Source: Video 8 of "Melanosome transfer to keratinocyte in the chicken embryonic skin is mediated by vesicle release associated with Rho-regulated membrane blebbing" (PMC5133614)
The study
The authors label melanocytes by electroporating neural crest cells of Hypeco nera chicken embryos at embryonic day 2 (E2), later peel off pieces of skin, embed them in agarose-containing medium and film the cells within the tissue by confocal microscopy. They study how melanocyte membranes behave and test the role of Rho-Rock signalling.

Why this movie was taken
It is a drug test on E9 melanocytes. Green is presumably gapEGFP, a membrane-tethered EGFP marking the melanocyte plasma membrane; unlabelled surrounding cells are dark. If this is Video 8, the Rock inhibitor Y27632 was added during filming, at 314 s, with frames every 20 s for 820 s. Single panel; no printed clock or scale bar is visible in the two frames checked.

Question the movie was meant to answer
Does the shape or activity of the melanocyte surface differ before and after the inhibitor is added, and if so, how?

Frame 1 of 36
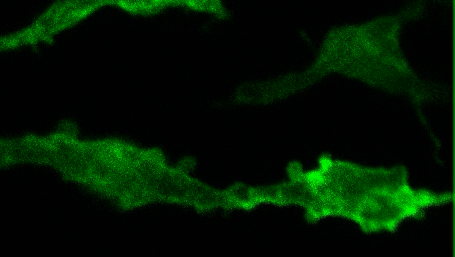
These are melanocytes in embryonic chicken skin, neural crest derivatives that extend dendrites between unlabelled, and so dark, skin cells. The membrane-tethered EGFP (presumably gapEGFP) outlines their surface. Beneath that membrane lies an actomyosin cortex. In other cells, Rho activates Rock, which keeps myosin II active and the cortex under tension. The resulting pressure can push membrane off a weakened patch of cortex as a round bleb, which new actin and myosin then pull back within a minute or two. If Y27632 is added later, as the background suggests, it tests whether these melanocytes' surface protrusions depend on that contractility.

The lower melanocytes are elongated, with a thick body tapering into a narrow, knobbly process that meets a brighter, broader body; one frame cannot say whether this is one cell or two in contact. Short rounded knobs stud both bodies and the process between them, a shape that fits blebs better than filopodia or flat lamellae, so contractility is probably intact. The dimmer neighbour above has smoother edges and sends out a blunt process and a thin thread, so protrusion type may differ between cells, though it may also lie partly out of focus. Whether the knobs are growing, retracting or stable needs later frames.

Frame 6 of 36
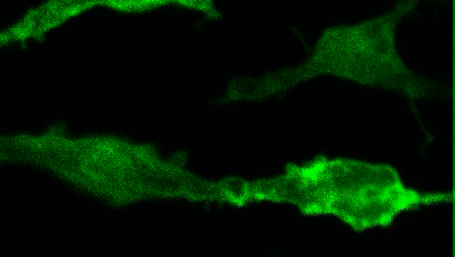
The brighter melanocyte is drawing in its surface knobs faster than it makes new ones, so its outline is becoming smoother. Its two upper knobs shorten gradually towards the body, the knob on its lower flank flattens, and the angular shoulder beside the thin process rounds out as the notch there fills in. Rounded protrusions sinking back into the body fit bleb retraction, in which actin and myosin probably rebuild under the membrane and pull it in. The pace is slow, though: at 20-30 s per frame, some of these knobs were still recognisable after about two minutes, so they sit at the slow end for blebs.

The dimmer body's knobs also fade and shorten but stay in place, and a slight change of focus could contribute. The upper neighbour's processes move with the general drift, so they show no clear growth.

If Y27632 arrives at 314 s, this smoothing comes before it and belongs to the untreated baseline, so later smoothing alone would be weak evidence for a drug effect.

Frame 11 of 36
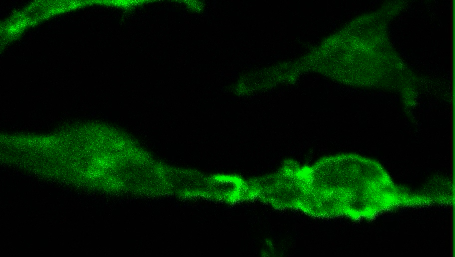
The brighter melanocyte is still remodelling its surface, and smoothing is no longer the whole story. Its older flank knobs sink in first, and its upper side rounds into a smooth dome. Knobs then reappear: a rounded one swells beside the bright membrane patch where one had just flattened, and small ones form on the lower flank. This renewal fits a cortex that still contracts and gives way locally, as in blebbing, though membrane label alone cannot show myosin activity. A faint, thin spike beside the patch looks more like an actin-based filopodium.

In the narrow process, the membrane ring opens into a hairpin that lengthens towards the dimmer body, perhaps where two cells overlap or one membrane folds.

The dimmer body loses its knobs, and the upper neighbour's long thread becomes shorter and thicker at its base. New structures entering the plane suggest that focal drift contributes. At either stated frame interval, this all precedes 314 s, so the untreated baseline includes both loss and renewal of protrusions.

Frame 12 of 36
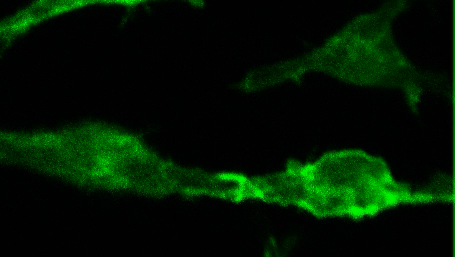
The brighter melanocyte keeps turning over its surface, with protrusions at different stages side by side. The low bulge on its lower flank near the narrow process sinks almost flat, and the small knobs farther along merge into a smoother edge, as expected if the cortex is pulling membrane back in. The rounded knob beside the bright patch persists with little growth, so it has outlasted at least one frame interval. The patch itself dims and spreads along the edge, probably because folded or stacked membrane is opening out, though a small focus shift could do the same.

In the narrow process, the closed end of the hairpin gains a bright oblique strand reaching the lower edge. This fits a shifting fold or cell overlap better than a bleb.

The melanocyte at the upper edge shows thin, branched spikes more clearly, probably filopodia, and the dimmer left-hand body has a faint thin spike at its shoulder. On Video 8 timing this is still before the drug, so bleb-like and spiky protrusions coexist in the baseline, on more than one cell.

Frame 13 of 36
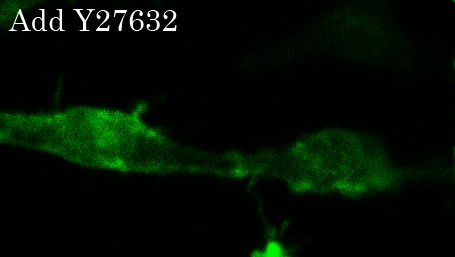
Y27632 enters the experiment here, as the on-screen label states, which supports the Video 8 identification and makes the earlier frames the untreated baseline. The drug blocks Rock's kinase activity. In other cells this lowers myosin II activity within minutes, reducing cortical tension and the pressure that drives blebs.

This first change cannot be credited to that alone. All the cells jump together by the same distance and the upper-right neighbour nearly vanishes, so adding the drug probably moved the tissue and changed the optical section. The jump also carries a very bright melanocyte into view below; only its branch tips had reached the field before. Filming may have paused too, because 36 frames at 20 s fall about two minutes short of the stated 820 s. The brighter melanocyte's dimmer rim and missing knob therefore do not show bleb loss; bulges persist on its lower flank.

The left-hand body shows a fine spike, probably a filopodium, and a thicker, blunt-tipped projection where a faint spike already stood. A short spike hangs from the narrow process, and the lower melanocyte sends a thin thread up towards it. Any of these may have grown during a pause or lain outside the earlier plane. Drug effects should be judged from this new plane onward.

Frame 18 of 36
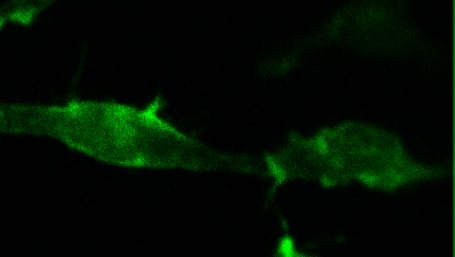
In the first two minutes or so filmed after Y27632, the melanocytes keep making and holding protrusions, and full bleb suppression is not evident. The right-hand body shows a rounded knob on its shoulder near the narrow process, which then becomes lower and more angular, and bulges remain on its lower flank. A new bulge this soon suggests that Rock was not yet fully blocked there, probably because the drug must diffuse through agarose and tissue, though refocusing could also have revealed it. All the cells dim and then recover midway, so that fading is focal and not retraction.

At the narrow process, the hairpin gives way to a bright oblique band, perhaps a cell boundary. The spike hanging from it lengthens until it lies beside the lower melanocyte's thread, so two cells may be probing each other.

The left-hand body keeps its filopodium-like spike, which gains a bright base. Its blunt projection changes more: the base broadens into a wedge and the bulbous tip becomes tapered. This fits a shift towards actin-driven protrusion as contractility falls, but one projection cannot establish a drug effect. Its flanks stay largely free of round blebs, as they already were when the drug arrived.

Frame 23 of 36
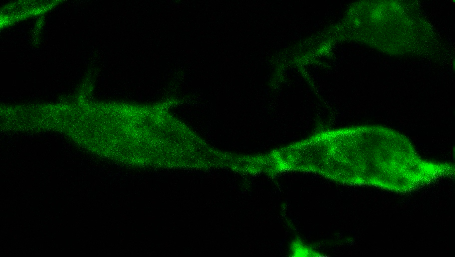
The melanocytes are now changing from rounded bulges to thin, spiky protrusions, the first response pointing towards Rock inhibition, about three to four minutes after Y27632. The right-hand body's knobs broaden, merge and sink until both flanks are smooth, with an even membrane rim. Lower myosin activity would reduce the cortical pressure that pushes blebs out, although this body became at least as smooth before the drug. Blebbing has not fully stopped: beside the narrow process, a round, ring-edged knob swells and shrinks within a few frames.

The lower melanocyte's thread appears to reach the narrow process next to that knob, then a gap opens and the thread falls back, so any contact lasts only a minute or so. Meanwhile, the upper neighbour extends several spikes from its blunt process. One lengthens stepwise into a thread reaching the right-hand body's upper edge, where a faint tuft appears, so contact is possible but unproven. The left-hand body's spike thickens and its wedge splays into fine branches, probably actin-driven growth favoured by weaker contractility. The right-hand and upper cells are also coming into focus, which may reveal some existing spikes, but the stepwise lengthening suggests real extension.

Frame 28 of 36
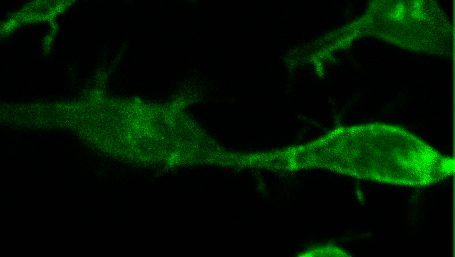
The right-hand melanocyte now makes thin protrusions in place of blebs, about five minutes after Y27632. Its flanks stay smooth with no new large round knob, while a spike emerges from the lower flank, lengthens within a frame or two and then persists. The tuft on its upper edge grows into several diverging threads. With Rock inhibited, weaker myosin contraction probably lowers the pressure behind blebs and lets actin-driven filopodia persist, though membrane label cannot show either directly.

The protrusions remain dynamic: the upper neighbour's long thread shortens over several frames as a bright membrane ridge builds along the same side of its process, and short, stubby branches then grow from the ridge, so any contact was brief. The left-hand body's thick spike frays into finer threads and its wedge fans out, although its dimming edge suggests some focal drift. Spikes on several cells strengthen the case for a drug response.

The oblique band in the narrow process straightens into a bar spanning its full width, and the label is about 1.3 to 1.6 times brighter on the right-hand side of it. Both favour two cells in contact over one.

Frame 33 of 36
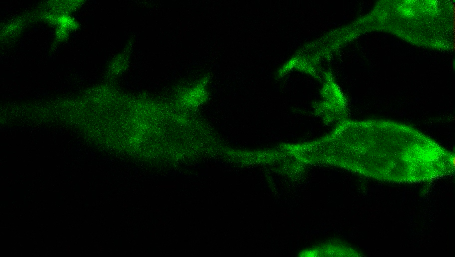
The melanocytes are now widening thin protrusions into ragged, sheet-like ones, about six to seven minutes after Y27632. On the right-hand body, the space between the tuft's diverging threads fills within about a frame, then the sheet enlarges and brightens until fine strands join its tip to the upper neighbour's process in this plane. True contact is not resolved. That process also spreads at its tip into a looped, then wedge-shaped fan, and the upper-left cell's side branch broadens. These shapes fit lamellipodia, probably built by branched actin; in other cells Rock restrains Rac through the Rac inhibitor ARHGAP22, so blocking Rock can favour such growth (PMC3989058).

The right-hand body's flanks show no sharp new round blebs, although a diffuse, out-of-focus lobe swells beneath the narrow process and cannot be classed. Its first lower spike fades while another appears nearer the far end. The left-hand body's wedge briefly becomes a rounded, bright lobe before tapering again. Its blurring outline suggests focal drift, but stepwise sheet growth beside the right-hand body's still-sharp rim argues against drift alone.

The band across the narrow process opens into a fork whose arms run into the right-hand body's two edges, as the end of one cell lying against another might look; a fold remains possible.

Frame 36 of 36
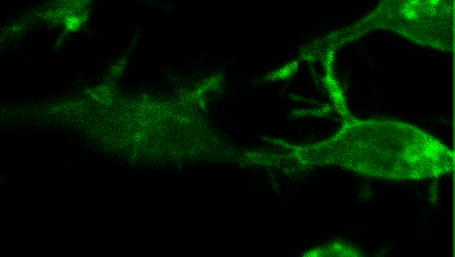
The melanocytes keep reshaping their protrusions about eight minutes after Y27632, and the sheet proves transient. Beside the right-hand body it opens into a loop, then narrows within two frames to a thick strand spanning the gap to the upper neighbour's process. Several finger-like branches lengthen from its side, and its base draws the body's edge into a small cone. This suggests that actin bundles replace the sheet, perhaps held by adhesion at the far end; touching in one plane does not prove contact. The upper neighbour's fan meanwhile narrows to a slender blade.

A new spike lengthens stepwise near the narrow process. On the lower flank, the spike nearer the far end lengthens, while the older one is only an out-of-focus stub. The left-hand body's lobe splits into branches. The fork in the narrow process closes into a band again, favouring two cells.

No new round blebs appear on the right-hand body's smooth flanks, though the diffuse lobe beneath the narrow process persists. Overall, rounded bulges gave way to branched spikes and brief sheets after the drug, consistent with Rock-driven contractility supporting blebs and restraining actin-driven protrusion. Baseline smoothing, pre-existing spikes and the focal shift limit that conclusion.

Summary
Melanocytes in embryonic chicken skin continually remodel their surface, here outlined by membrane-tethered EGFP. In other cells, Rho and Rock keep myosin II contracting the cortex, and the resulting pressure pushes out blebs, while actin polymerisation builds filopodia and sheets. Before the drug (frames 1-12, roughly the first four to five minutes), the right-hand body drew in its round knobs until it was smooth by frames 8-9, then made a few new ones. Thin spikes were already present on several cells. Y27632 is labelled at frame 13, when the tissue and optical plane also jumped and filming may have paused. Knobs persisted for about two minutes, then the right-hand body's flanks became smooth by about three to four minutes (frame 23). Spikes were present on several cells by about five minutes (frame 28). A sheet spread at six to seven minutes (frame 33), then narrowed into a branched strand by about eight (frame 36). The cells stayed active throughout, so the drug did not halt protrusion. Times are approximate because the frame interval is uncertain: 36 frames at 20 s fall about two minutes short of the stated 820 s.

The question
Partly. The melanocyte surface differs after Y27632: round, bleb-like knobs (frames 1-6 and 11-12) give way to smooth flanks bearing thin, branching spikes and brief sheets (frames 23-36). The clearest comparison is the right-hand body in frames 1 and 11 against 28 and 36. The gain of branching protrusions, which develops over minutes and on several cells, is stronger evidence than the smoothing, because the right-hand body was at least as smooth in frames 8-9, before the drug. The result is consistent with Rock-driven contractility supporting blebs and restraining actin-driven protrusion. It matches the authors' legend for Video 8, and their legend for a companion movie reports less blebbing with C3, a Rho inhibitor. Other weaknesses remain: some spikes pre-existed, and the focal plane moved at addition and afterwards, so some structures may simply have come into view. This movie has no vehicle control or washout, and the label does not report myosin or actin.

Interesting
First, a sheet from the right-hand body narrows into a strand spanning the gap to the upper neighbour (frames 33-36), its base pulling the cell edge into a cone. It may be an adhesive bridge under tension, which would be notable with Rock inhibited. Earlier, a thread from the lower melanocyte appeared to reach the narrow process and then drew away (frames 18-23), so brief probing between cells may be common. Confidence in the strand is high, in contact low. Two-colour labelling with z-stacks would test contact, and laser-cutting the strand would test tension.

Second, a bright band crosses the narrow process from about frame 17, straightens, forks and re-forms (frames 25-36), with brighter label on its right-hand side in frames 24-27. It probably marks a contact between two melanocytes that reshapes, but a membrane fold is possible. Confidence is moderate; mosaic two-colour labelling and cadherin staining would decide.

Third, some pre-drug knobs last about two minutes or more, slow for blebs, and coexist with spikes. Slow cortical recovery could hold them, or they may be filled with actin. Confidence is moderate for their persistence, low for the cause. Faster volumetric imaging with F-actin and myosin II reporters would distinguish these.

